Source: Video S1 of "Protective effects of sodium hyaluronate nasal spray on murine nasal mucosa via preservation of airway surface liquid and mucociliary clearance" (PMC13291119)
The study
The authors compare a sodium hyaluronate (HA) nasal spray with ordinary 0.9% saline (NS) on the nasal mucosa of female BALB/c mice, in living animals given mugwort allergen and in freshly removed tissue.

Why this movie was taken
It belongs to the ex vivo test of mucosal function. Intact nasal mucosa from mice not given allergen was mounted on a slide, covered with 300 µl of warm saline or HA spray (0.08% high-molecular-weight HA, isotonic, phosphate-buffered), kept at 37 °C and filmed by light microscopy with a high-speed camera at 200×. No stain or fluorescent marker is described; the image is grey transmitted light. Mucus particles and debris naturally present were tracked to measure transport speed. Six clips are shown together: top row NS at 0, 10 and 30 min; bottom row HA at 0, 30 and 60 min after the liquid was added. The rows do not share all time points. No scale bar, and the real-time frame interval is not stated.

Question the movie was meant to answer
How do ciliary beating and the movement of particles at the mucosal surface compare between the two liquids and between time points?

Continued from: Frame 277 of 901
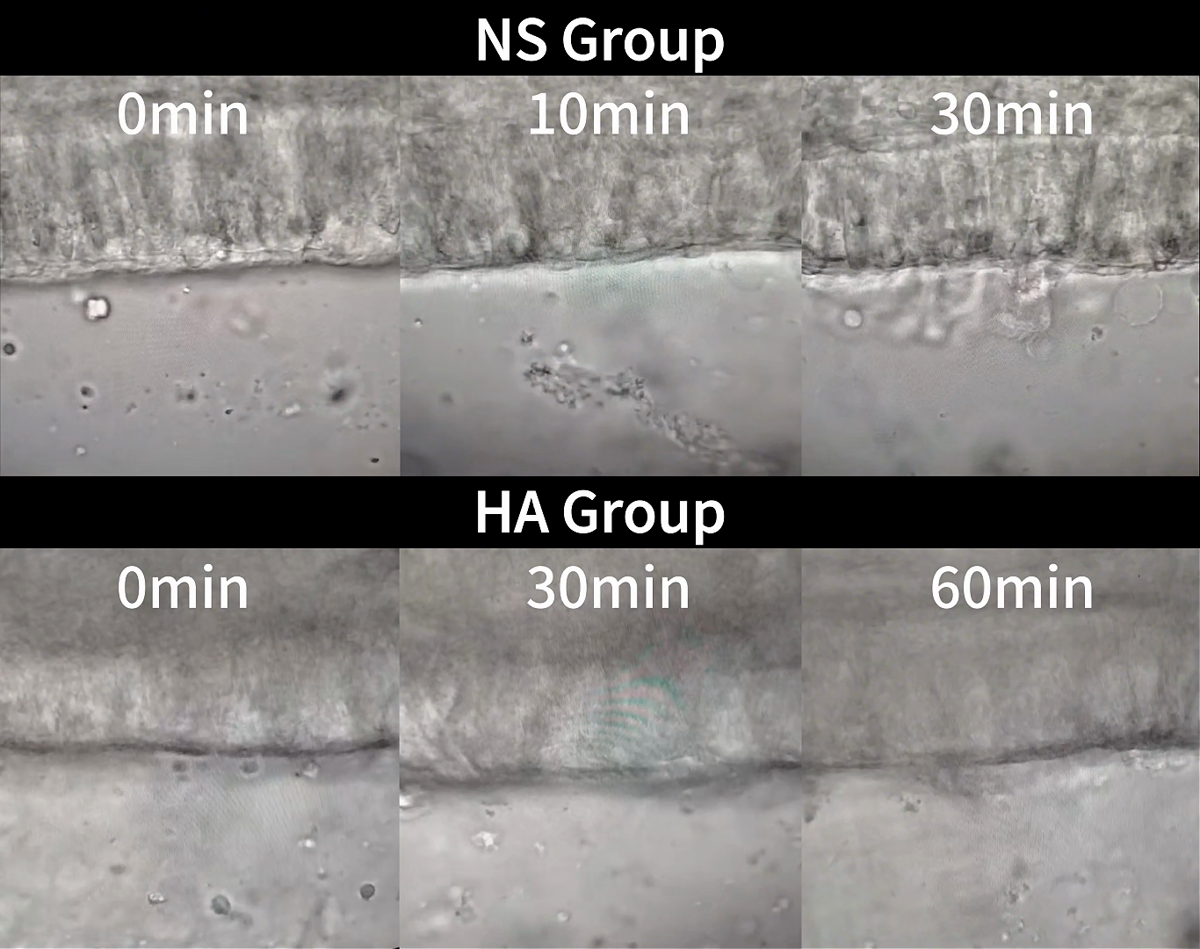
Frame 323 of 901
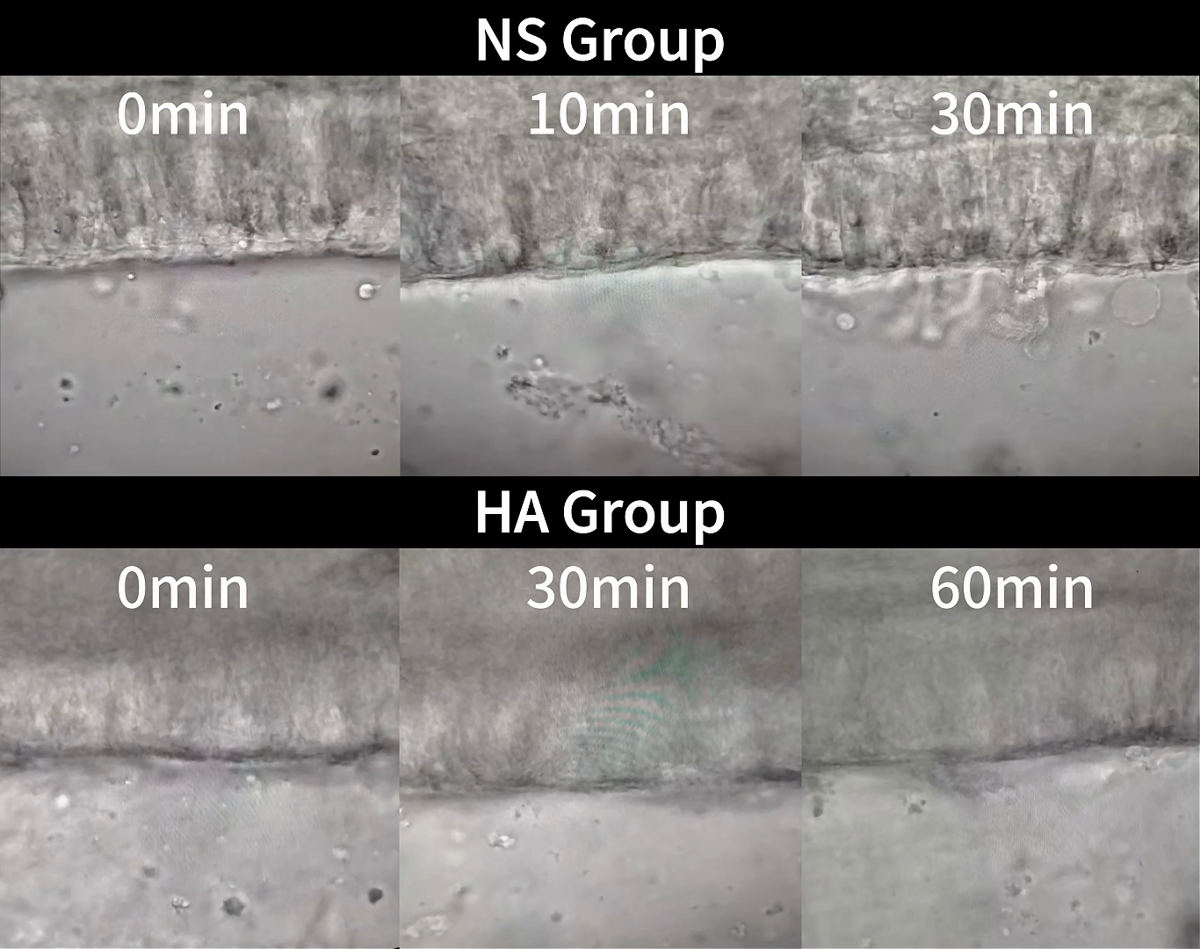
The fresh epithelium in saline still pumps strongly along its apical surface, with flow falling off into the liquid. The large sphere leaves view ahead of everything deeper, and it surges briefly while a speck nearer the border keeps its pace, perhaps because cilia touched it or it entered faster flow. The deepest dark debris looks almost still only because the whole tissue slides the other way here by about half a cell's height or less; measured against the cells, that debris still drifts at about half the near-border speed. Bulk flow is therefore not excluded, and the gradient, not stillness at depth, is the evidence for ciliary drive.

Fresh HA keeps the same pattern: border clumps sweep out of view about four times as fast as the deepest debris.

At 10 min in saline, the clump truly creeps against the cells while the preparation itself drifts. At 30 min the bulges stay put as the faint dark body finishes sliding past them. In HA at 30 min the tissue shifts mainly across the border, so the advance of near-surface specks along it is real transport. At 60 min, a clump lies beside the cells and creeps along while deeper debris lags. Border flicker continues in every clip, though faintly in HA at 30 min.

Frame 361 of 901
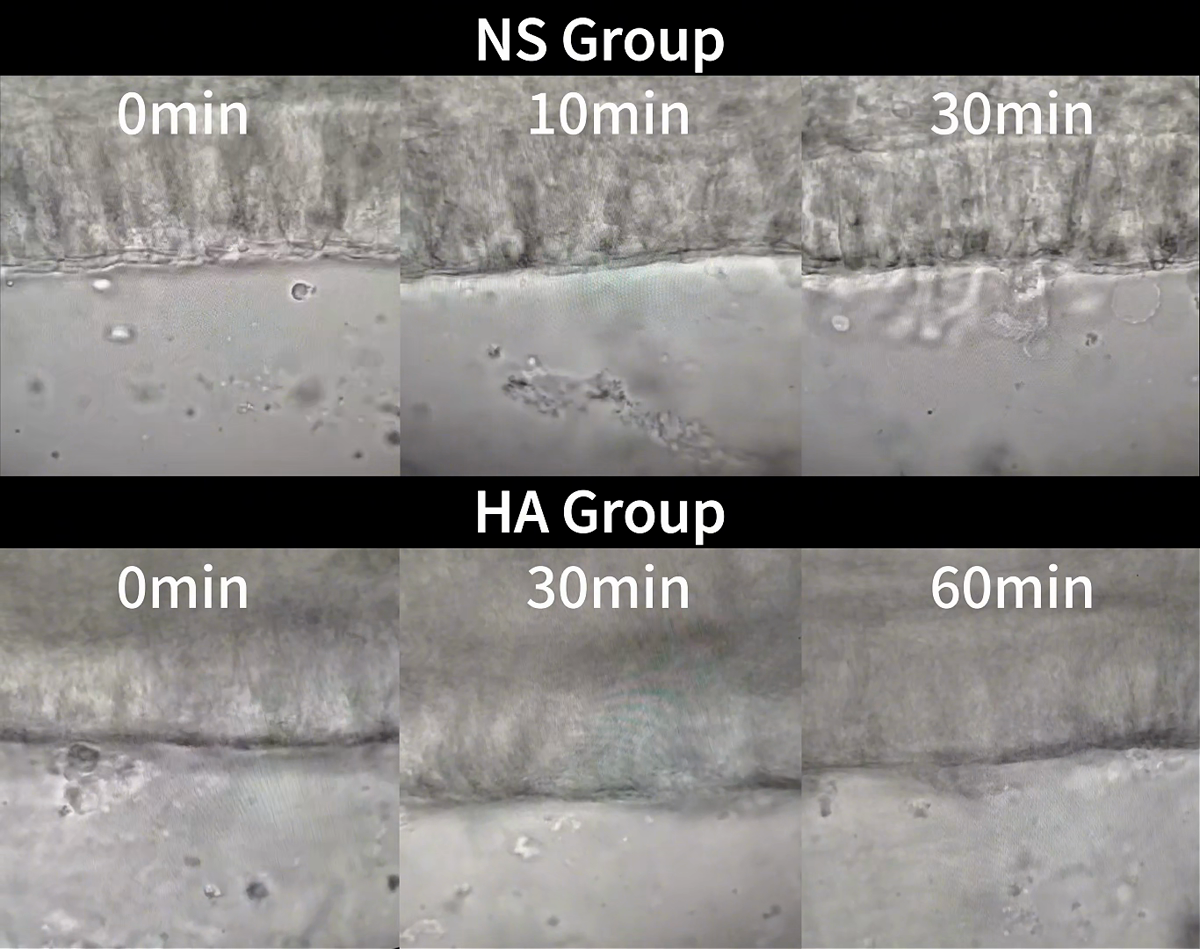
Ciliary drive in HA persists at 30 min: clumps and specks near the cells advance along the tissue at roughly a third of the fresh HA pace while the deepest debris stays still and the border barely shifts along its length. The border also flickers about every seven or eight frames, so slower beating and slower transport appear together.

In fresh HA, the epithelium carries in a much larger aggregate along its apical surface, moving clearly faster than the deep dark clump. It sharpens as it enters the focal plane, revealing granules and rounded, cell-sized bodies; it is probably mucus holding shed cells. Fluid drag or direct contact with cilia could move a load this size.

Fresh saline keeps its gradient: a round particle near the cells travels over twice as far as the dark one deeper down. Its early rush coincides with a slide of the whole preparation, so it does not report a burst of pumping.

Saline at 10 min keeps a slow graded flow. At 30 min free specks only creep past attached bulges although the border still ripples. HA at 60 min also creeps, fastest near the cells, as its border flickers slowly.

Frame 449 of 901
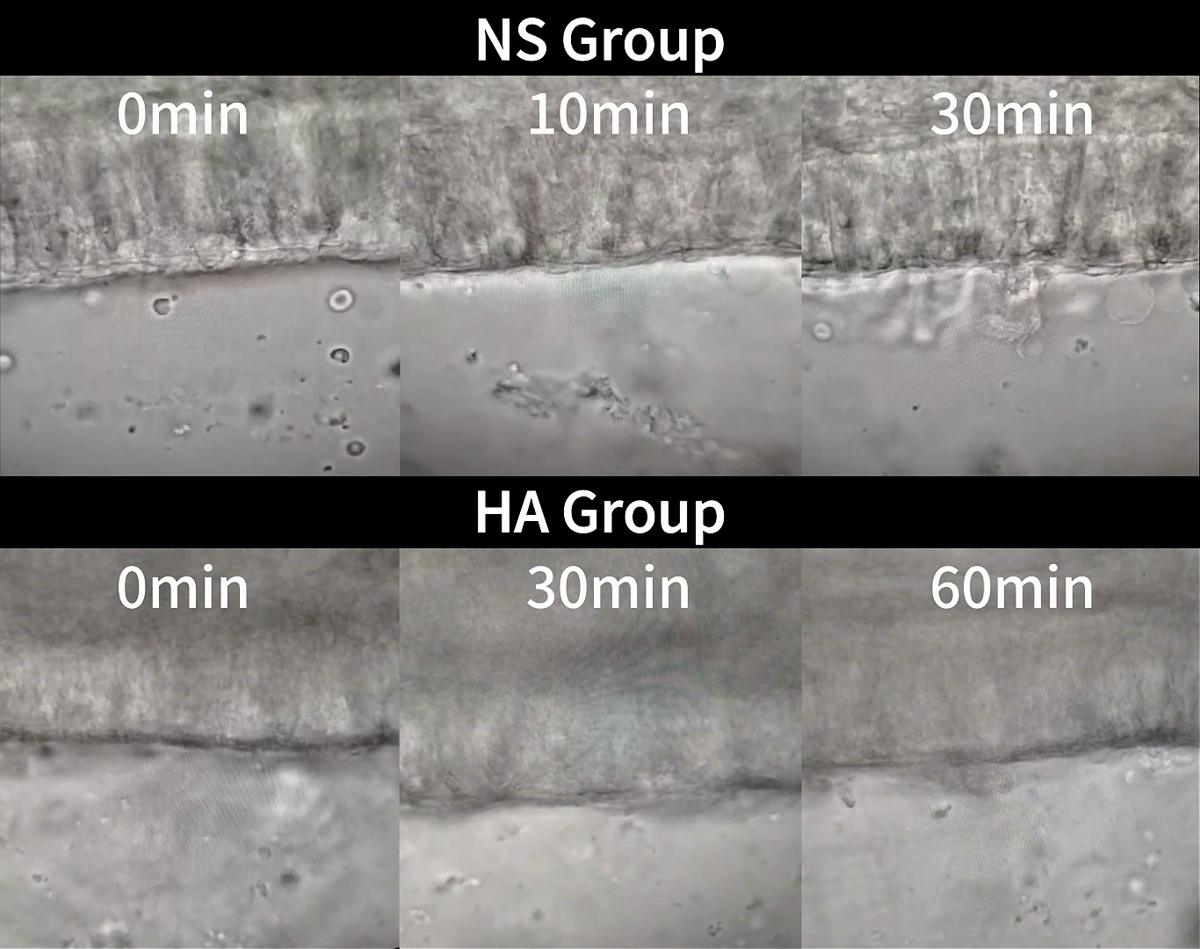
The fresh saline epithelium keeps pumping fastest against its own surface. A bright body skimming the border moves about twice as fast as the tailed round particle just beyond it, which in turn travels over twice as far as the deepest debris. The tissue drifts slightly the same way, but by far too little to explain this stream. One bright particle beside the cells stays almost in place, probably held by mucus or adhesion, showing that proximity alone does not ensure clearance.

In fresh HA, the large aggregate travels roughly six times as far as the deep dark clump, turning and then blurring out of focus. Sustained carriage of this load supports strong surface drive.

At 10 min in saline, one speck close to the border clearly outpaces the clump; at 30 min the bulges stay attached while free specks creep. HA at 30 min gives its firmest sign of transport so far: near-border debris moves several times as fast as material deeper down, while the tissue slides the opposite way and disguises it. At 60 min near-surface debris edges slightly ahead of the deeper cluster. Flicker at the borders remains quick in the fresh clips, slower in HA at 30 min and slower still in saline at 30 min and HA at 60 min.

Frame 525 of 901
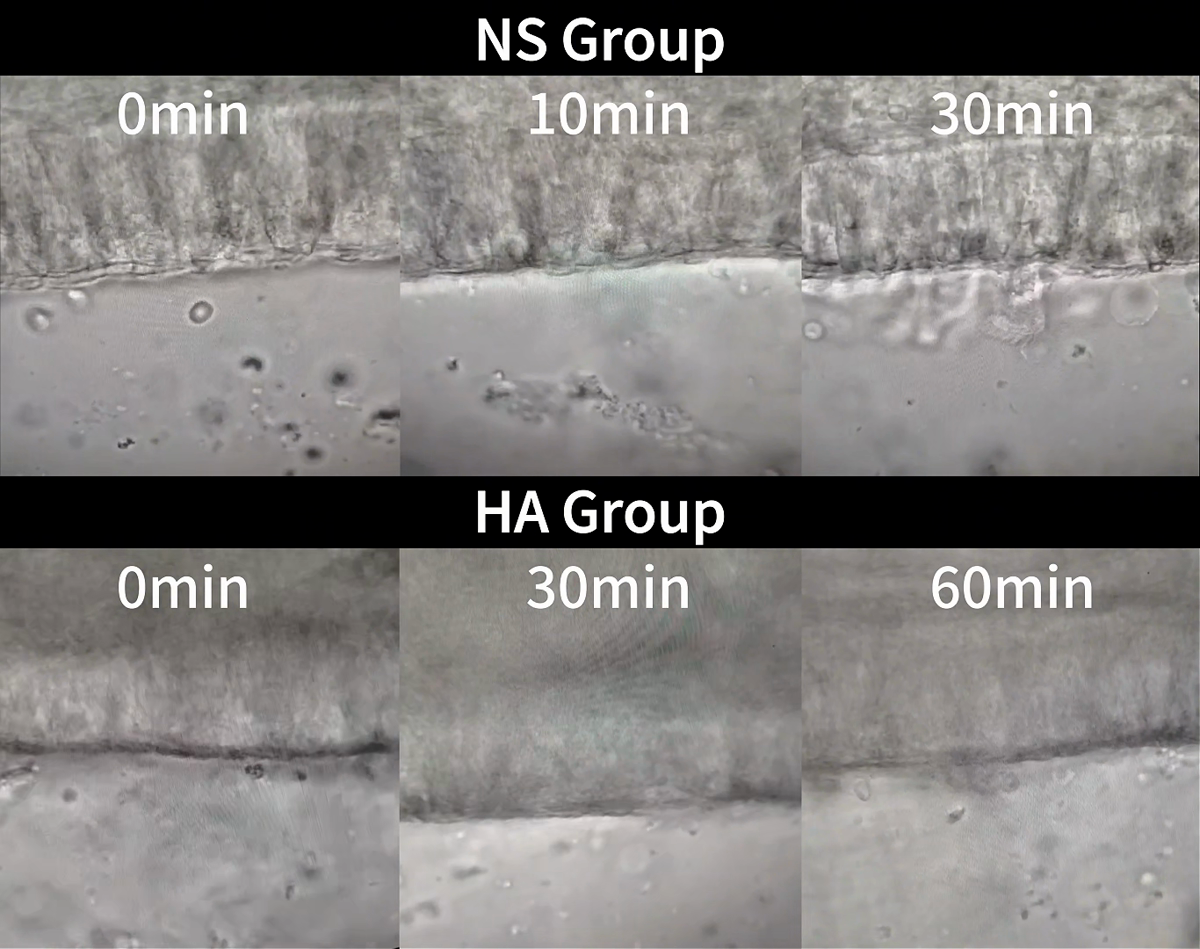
The fresh epithelium in saline still pumps liquid along its apical surface. A round body near the cells travels about one and a half times as far as the ring just deeper, and roughly three times as far as the lowest debris, so the layered flow persists.

In fresh HA, the epithelium carries a rounded, possibly cell-sized body close along its border at a steady pace while deep debris barely moves. Dark clumps pass behind and ahead of it, so supply to this surface stream continues.

HA at 30 min sustains its surface current: debris near the border moves about a third to half as fast as in fresh HA, the next layer much less, and the deepest hardly at all. The tissue itself scarcely moves along the border here, so this gradient belongs to the liquid.

HA at 60 min is slower. The elongated clump advances only about half its own length, slightly ahead of the deeper cluster, while small specks closer to the cells move several times faster. In saline, a speck outpaces the large clump at 10 min, but at 30 min free specks only creep and the bulges stay attached. The borders still flicker in all six clips.

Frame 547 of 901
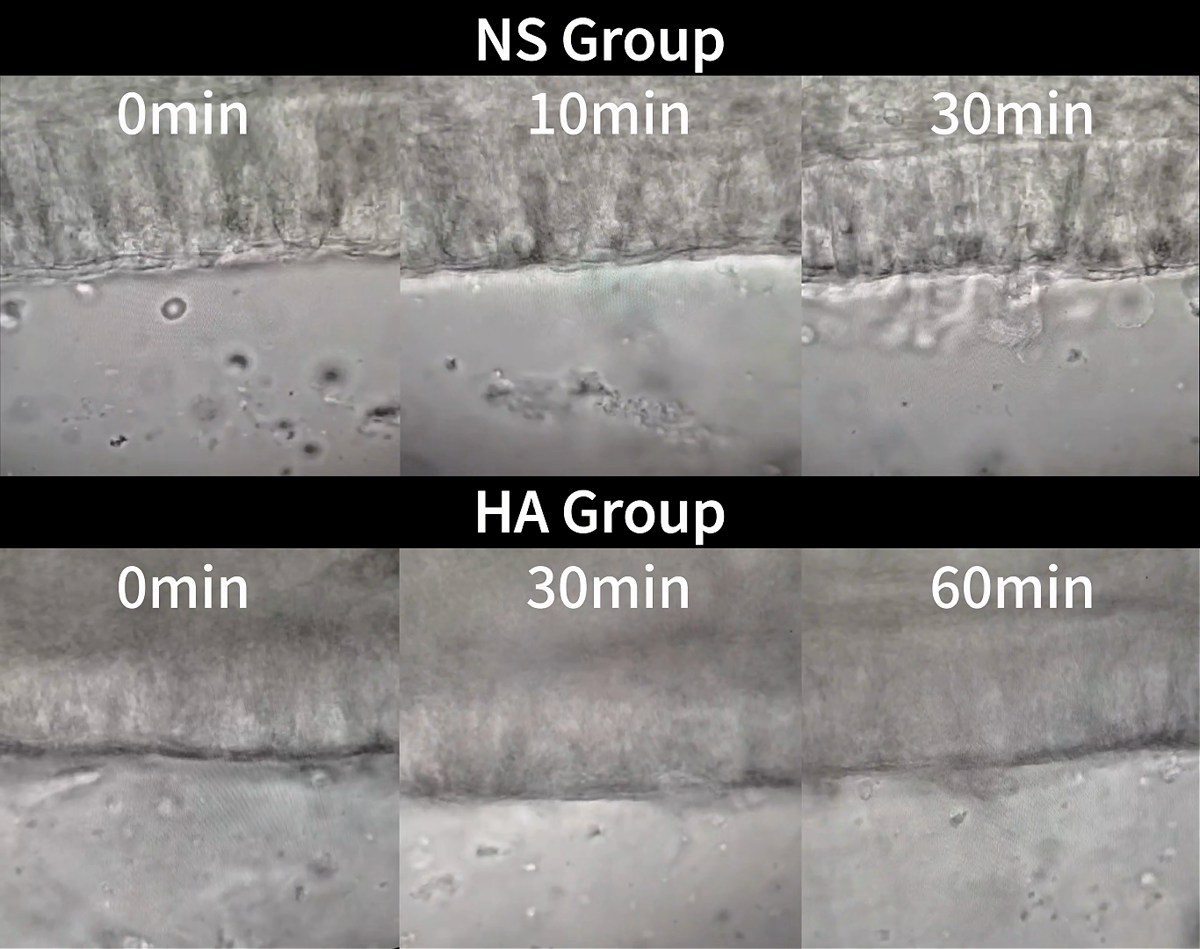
Freshly mounted epithelium in saline keeps driving its surface current: the ring-shaped body and a second round particle near the cells travel equally far, roughly twice as far as the dark particle at mid-depth and about three to four times as far as the deepest debris. The bright particle on the border itself stays put, probably held by mucus or adhesion.

In fresh HA, the epithelium draws an elongated body in along its apical surface, at least three times faster than the deep clump, while the dark border clumps leave or lose focus. At 30 min in HA, tissue and debris shift together, sideways and along the border, yet particles near the cells still gain on them while the deepest debris does not, so the surface current survives the shift.

HA at 60 min keeps its slow pace. The elongated clump covers little ground in this short interval, as expected if its creep is steady, and small specks closer to the cells run ahead of it. In saline at 10 min, near-border specks lead slowly; at 30 min little moves and the bulges remain attached, although the border continues to ripple.

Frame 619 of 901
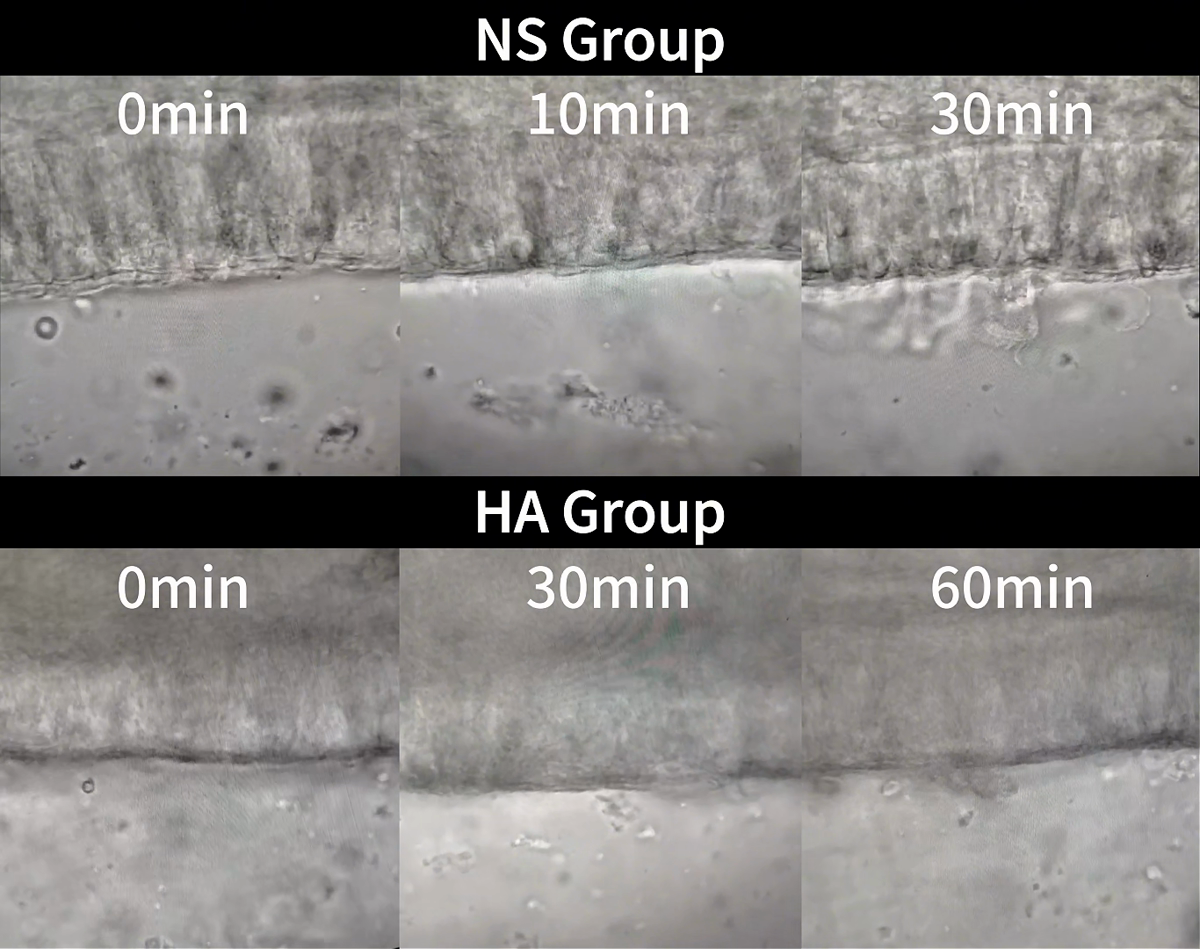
Ciliary drive in HA continues at 30 min. A granular clump near the cells advances along the tissue in small successive steps, two to three times as far as looser material deeper in the liquid, while the border barely shifts along its length and flickers about every eight frames. A larger, loose aggregate also becomes visible just beneath the border, probably mucus with debris, though a focus change could have revealed it.

In fresh saline, the epithelium maintains its layered current: the ring-shaped body travels over one and a half times as far as the mid-depth dark particle and about three times as far as the deepest debris. In fresh HA, the elongated body is lost from view and a small round particle enters near the border, moving quickly.

At 10 min in saline, a speck outpaces the large clump, but both move little. At 30 min, the bulges stay attached and free specks creep, even though the border still ripples about every twelve frames. HA at 60 min creeps too, with small near-border specks two to four times as fast as the elongated clump.

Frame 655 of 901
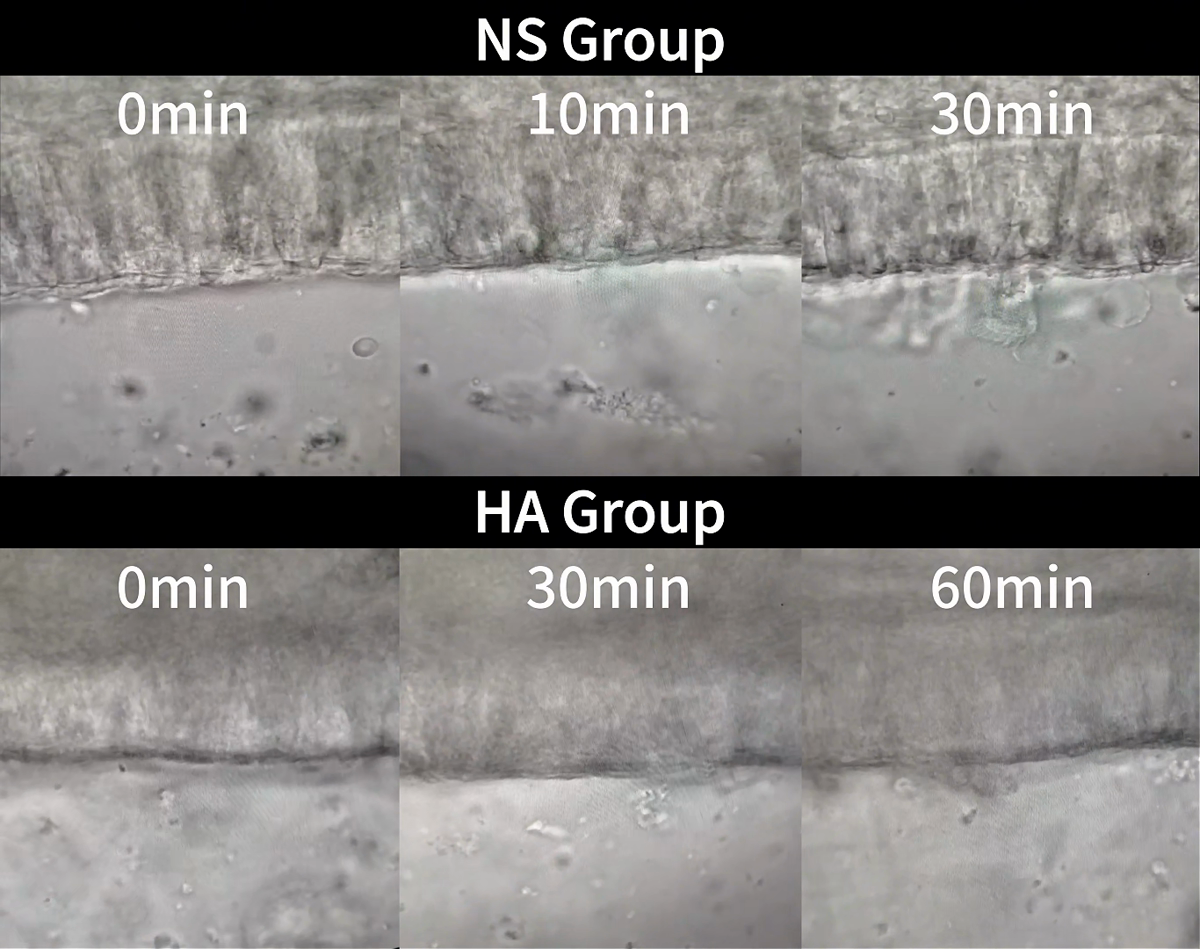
At 30 min in HA the epithelium still drives flow along its surface. The granular clump beside the cells keeps advancing in small steps, about two to three times as far as the bright piece slightly deeper, while the deepest debris barely moves. The border itself shifts mainly across its length, so sample movement does not account for that layered transport.

Fresh saline tissue sustains its current. The ring-shaped body near the cells leaves view having moved about twice as fast as the mid-depth dark particles and nearly three times as fast as the deepest debris, and another round body enters behind it. The bright particle at the border stays held.

In fresh HA, the small round particle is swept steadily along the border, turning from a ring to a bright spot and then granules, while deep debris creeps. Tumbling in shear is likely, with focus changes contributing.

Saline at 10 min moves slowly but still graded, and at 30 min free specks only creep past the bulges. HA at 60 min shows the same slow creep, led by specks close to the cells. All the borders keep flickering, so weak transport in the later clips reflects slower or less effective beating, not its absence.

